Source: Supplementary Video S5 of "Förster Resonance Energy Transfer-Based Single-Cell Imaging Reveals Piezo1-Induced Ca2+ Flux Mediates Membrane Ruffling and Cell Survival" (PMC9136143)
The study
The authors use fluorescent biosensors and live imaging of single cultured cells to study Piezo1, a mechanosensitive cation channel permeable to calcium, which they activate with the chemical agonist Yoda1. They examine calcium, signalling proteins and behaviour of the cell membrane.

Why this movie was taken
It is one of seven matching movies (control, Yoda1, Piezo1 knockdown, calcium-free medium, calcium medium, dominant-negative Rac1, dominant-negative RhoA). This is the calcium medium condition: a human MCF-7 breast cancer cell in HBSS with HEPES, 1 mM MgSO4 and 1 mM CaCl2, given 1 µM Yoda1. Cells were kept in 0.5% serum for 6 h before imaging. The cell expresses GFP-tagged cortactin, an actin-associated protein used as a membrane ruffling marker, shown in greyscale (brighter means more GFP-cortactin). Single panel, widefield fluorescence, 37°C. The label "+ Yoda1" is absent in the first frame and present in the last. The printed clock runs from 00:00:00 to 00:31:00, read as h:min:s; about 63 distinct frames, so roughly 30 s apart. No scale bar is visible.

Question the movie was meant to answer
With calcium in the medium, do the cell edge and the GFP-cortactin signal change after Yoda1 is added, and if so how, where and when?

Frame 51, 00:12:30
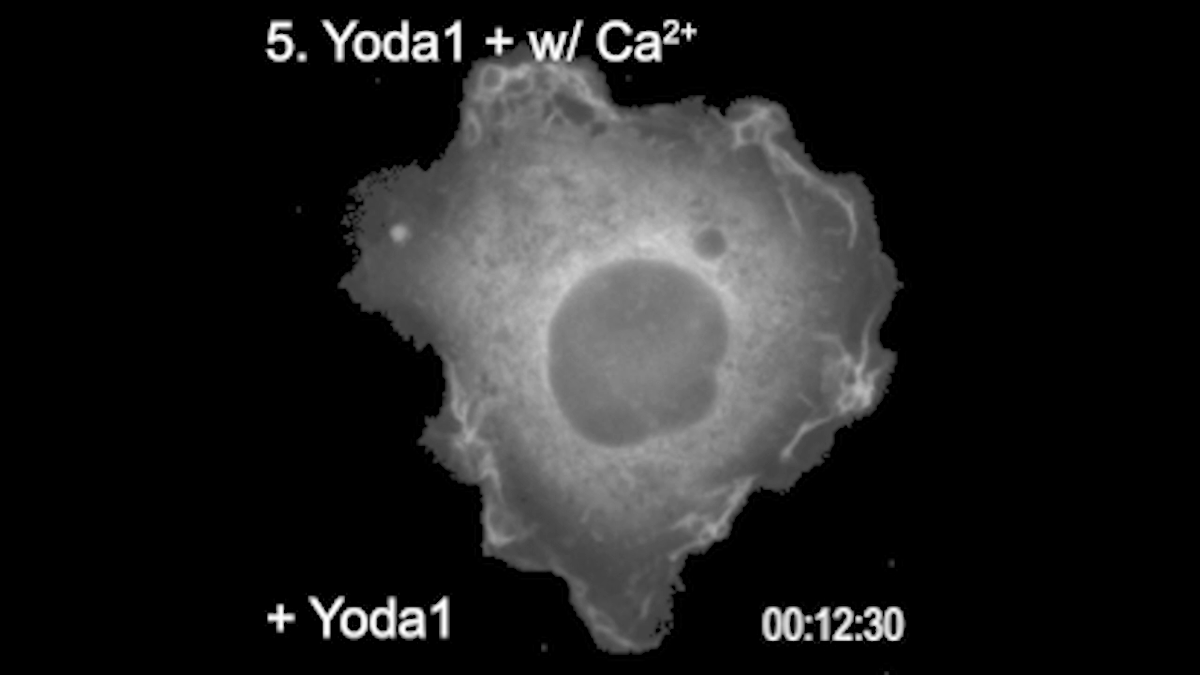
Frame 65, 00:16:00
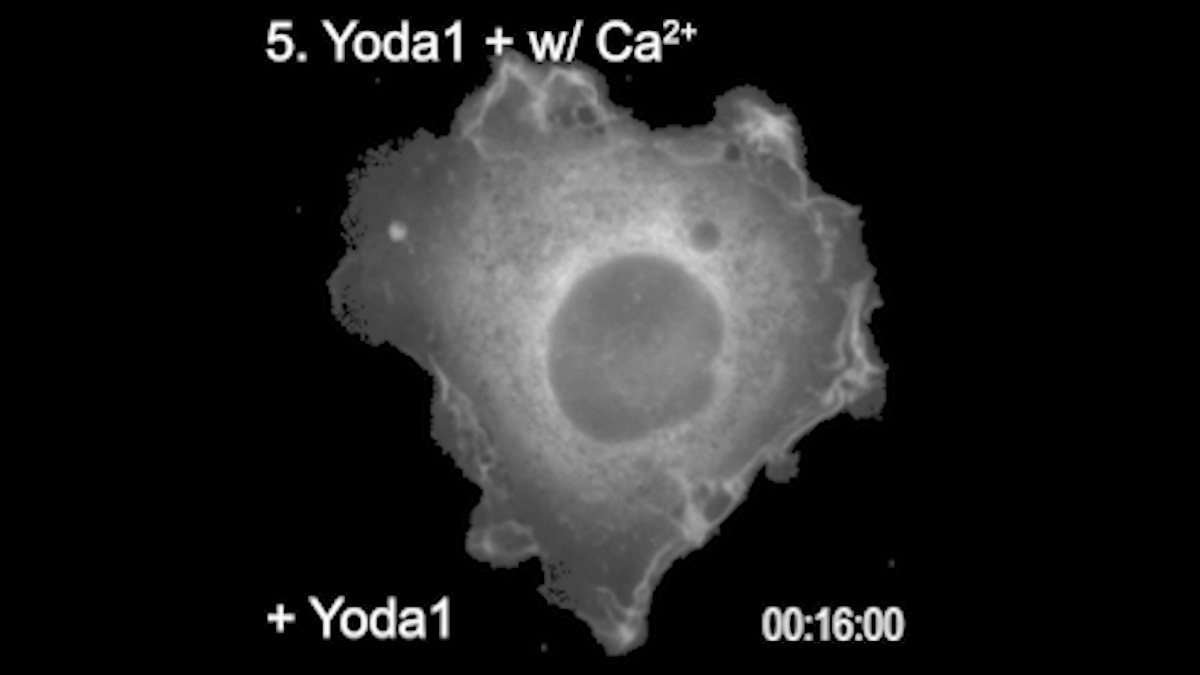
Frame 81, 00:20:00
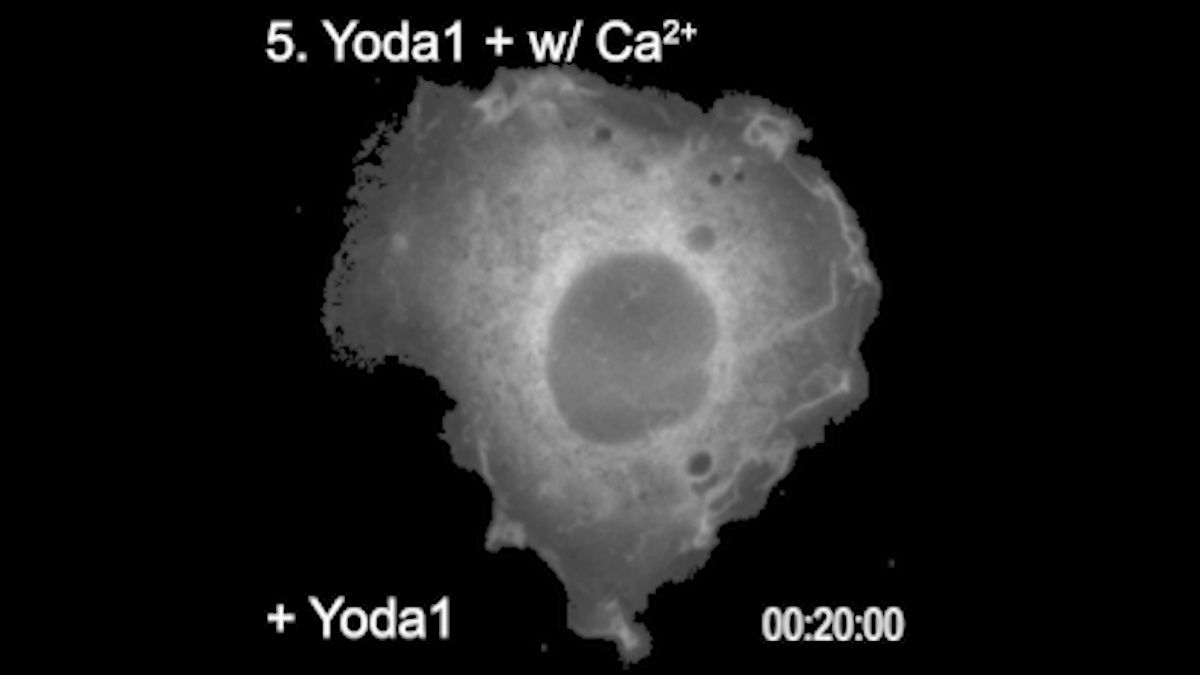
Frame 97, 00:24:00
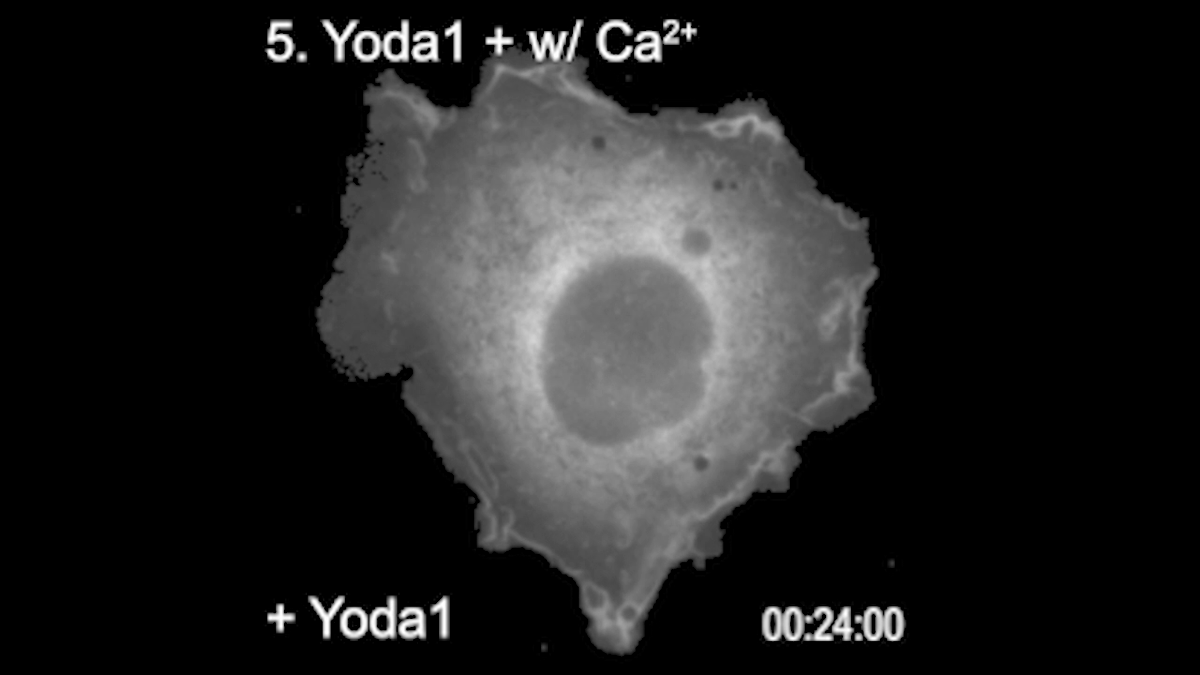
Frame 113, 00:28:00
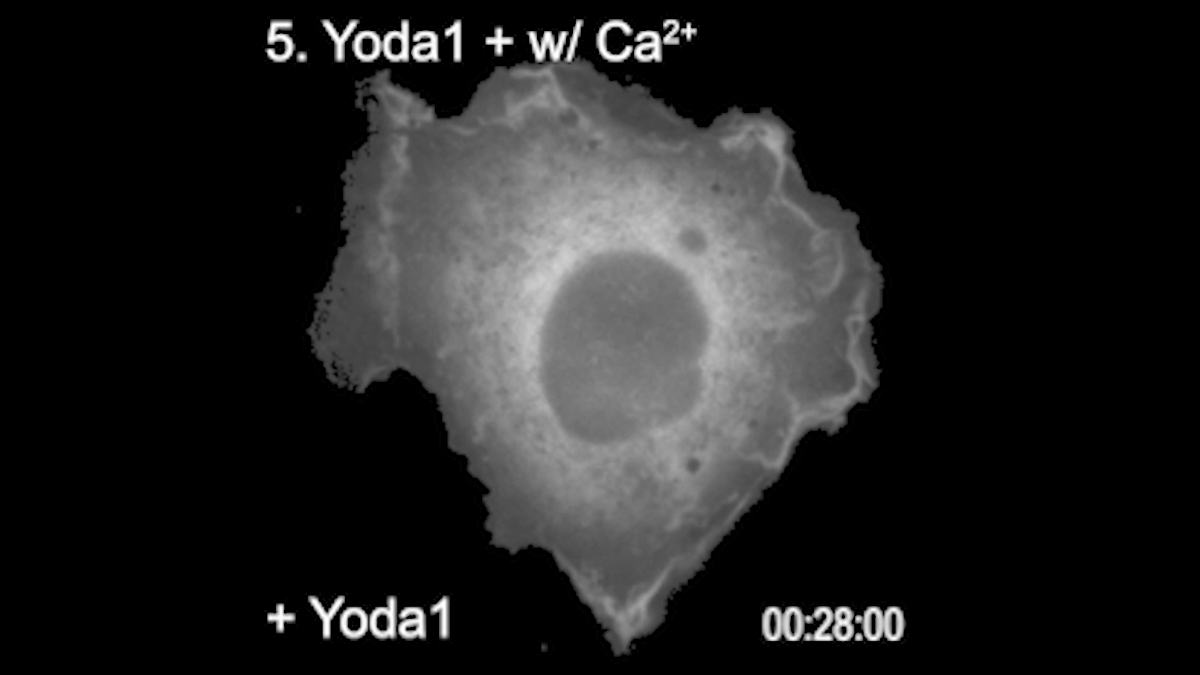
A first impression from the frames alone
Opposite margins may alternate in a see-saw of protrusion and retraction. Seen: the margin behind the shoulder draws in around 13:30-16:00, refills by 18:00-20:00, hollows again by 22:00-24:00 and fills by 26:00-28:00. The flank below the narrow lobe tends to do the reverse: it draws in during 16:00-20:00, advances by 24:00, partly retracts by 28:00 and re-extends by 31:00. Established: a protruding edge can raise membrane tension and restrain protrusion elsewhere, and Piezo1 is gated by membrane tension. Inference: a shared limit on membrane or tension, perhaps sensed by Piezo1, could make distant margins compete while total area still grows slowly. Only about two cycles are visible, and the notes sampled every 4 min, so the apparent rhythm could partly come from sampling.

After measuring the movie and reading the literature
Apparent cell-edge see-saw is probably a sampling illusion
After Yoda1, two stretches of this one cell's edge advance and retreat every several minutes, but measured every 30 seconds they drift in and out of step, and the apparent see-saw probably comes from comparing them only every few minutes.

The tests this claim needs first: repeat cells in the same condition, and membrane tension with calcium, cannot be run on this material. The full-rate correlation of opposite edges, which can be run, came out against a see-saw. The sampling account is itself only partly secured.

After Yoda1 this MCF-7 cell spreads (162,525 px at 4 min, 200,261 at 10 min) and its edge becomes restless; protruded area per step rises from about 2,260 to 3,473 px. The reader's individual movements are largely there. The upper margin advances near 10, 20 and 29 min and hollows near 15.5 and 25.5; the lower-left flank advances near 9.5, 16 and 22.5 and draws in near 13.5, 19.5 and 27.

They do not stay opposed. From 12.5 min r=0.00. One swing opposes (14.5-21 min, r=-0.87), but the next window is in phase (20.5-27, r=+0.63), and independent traces with the same rhythms produce such a window often enough (p=0.17). In this cell 0 of 63 far sector pairs reach r=-0.6. A grid like the reader's gives r=-0.72, and shifting a 4-min grid gives -0.82 to +0.93. Against this account, the effect disappears at the strictest threshold, and for the right margin, the other reading of the location, the sparse grid shows nothing while full rate shows a weak, non-significant -0.19 to -0.32 at two thresholds.

Is there weaker coupling? Mean far-pair r is -0.069 (p=0.026), but it is -0.065 in both the control and the Piezo1 knockdown and +0.054 in the Yoda1 movie. Opposed pairs exceed chance in 4 of 4 quiet movies (control, knockdown, calcium-free, Rac1 N17) and in neither of the 2 strongly cycling ones. The area-competition test is negative here (ratio 1.35, p=0.81) and positive in the knockdown. Slow drift or translation may explain the quiet movies; that is untested. None of this pattern fits a limit sensed by active Piezo1.

A true correlation of -0.7 would be found 78% of the time, one of -0.5 only 41%, so weak coupling in this one cell stays open.

Strong cycling appears in this movie and the Yoda1 movie, 2 of 6 opened, in line with the paper's ruffling result. The paper's Figures 7-9 and Supplementary Figure S6 plot no edge alternation. Local repeated protrusion and retraction is already described (PMC3914813). Local actin or Rac/Rho control of these margins is inferred, not shown. Nothing new is left standing.

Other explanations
1) Membrane-tension or area competition sensed by Piezo1, about 5%. For: opposed swing at 14.5-21 min, r=-0.87; mean far-pair r -0.069 (p=0.026); 7 of 9 diametric pairs negative. Against: swing p=0.17; the same or stronger mean far-pair value in control (-0.065, p=0.004) and Piezo1 KD (-0.065, p=0.012); +0.054 in the Yoda1 movie; area variance ratio 1.35. The competition test did come out positive in Piezo1 KD (registered ratio 0.33, p=0.0; velocity 0.75, p=0.25), the reverse of what a Piezo1-sensed limit predicts. Tension and calcium were not measured.
2) Drift or whole-cell translation, about 10% as main cause of any residual opposition. For: view shift of -17 px in x by 6 min, then about -10 px creep; registration weakened right/flank from -0.46 to -0.26; protruded and retracted area correlate +0.84 in KD and +0.64 in Rac1 N17, as translation would give. Against: top/flank is 0.00 in both frames.
3) Travelling wave with a 2-2.5 min lag, about 5%: +0.71, p=0.26.
4) Display threshold at the clipped background (about grey 65), about 5%: 35 and 60 agree, 75 changes values.

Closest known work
Nearest, PMC3914813 (opened, passages): lamellipodia repeatedly form and retract in all directions from local excitable actin dynamics without oscillating upstream signals. Same: repeated local cycles. Differs: mathematical model fitted to other cells; no Piezo1.
PMC10724141 (opened, passages): local protrusion-retraction cycles in A431 cells with Rac enriched in protrusion and Rho in retraction. Same: local cycles; differs: spontaneous, no Yoda1.
PMC13279283 (opened, passages): local Rac protrusion raises membrane tension and activates Rho at the opposite side; its introduction describes tension-based global competition. It is the nearest to the proposed mechanism, in other cells with optogenetics; not demonstrated here.
Not opened, openings only: PMC7380942, PMC8942371, PMC8577841.
Left as new: nothing established.

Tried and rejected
Zero-lag and lagged correlations, two start times, lab and registered frames, several region definitions, three thresholds, all far sector pairs in six movies, windowed correlation against surrogates, area-variance competition test. Injecting antiphase sinusoids of 2-6% of sector area into already cycling sectors failed as a positive control (pair r +0.21 to -0.11); replaced by simulated traces of set correlation. Control movie gave area ratio 0.85-0.88, Ca-free 0.68-0.69 (p=0.13-0.17), Yoda1 2.47, Rac1 N17 1.33-1.85. First segmentation script failed. Nucleus centroid was wrong in frame 1 and was not used. Most background specks are fixed in the image, so do not report stage drift. Not possible here: repeat cells in the same condition, tension or calcium in this cell, Video 7.

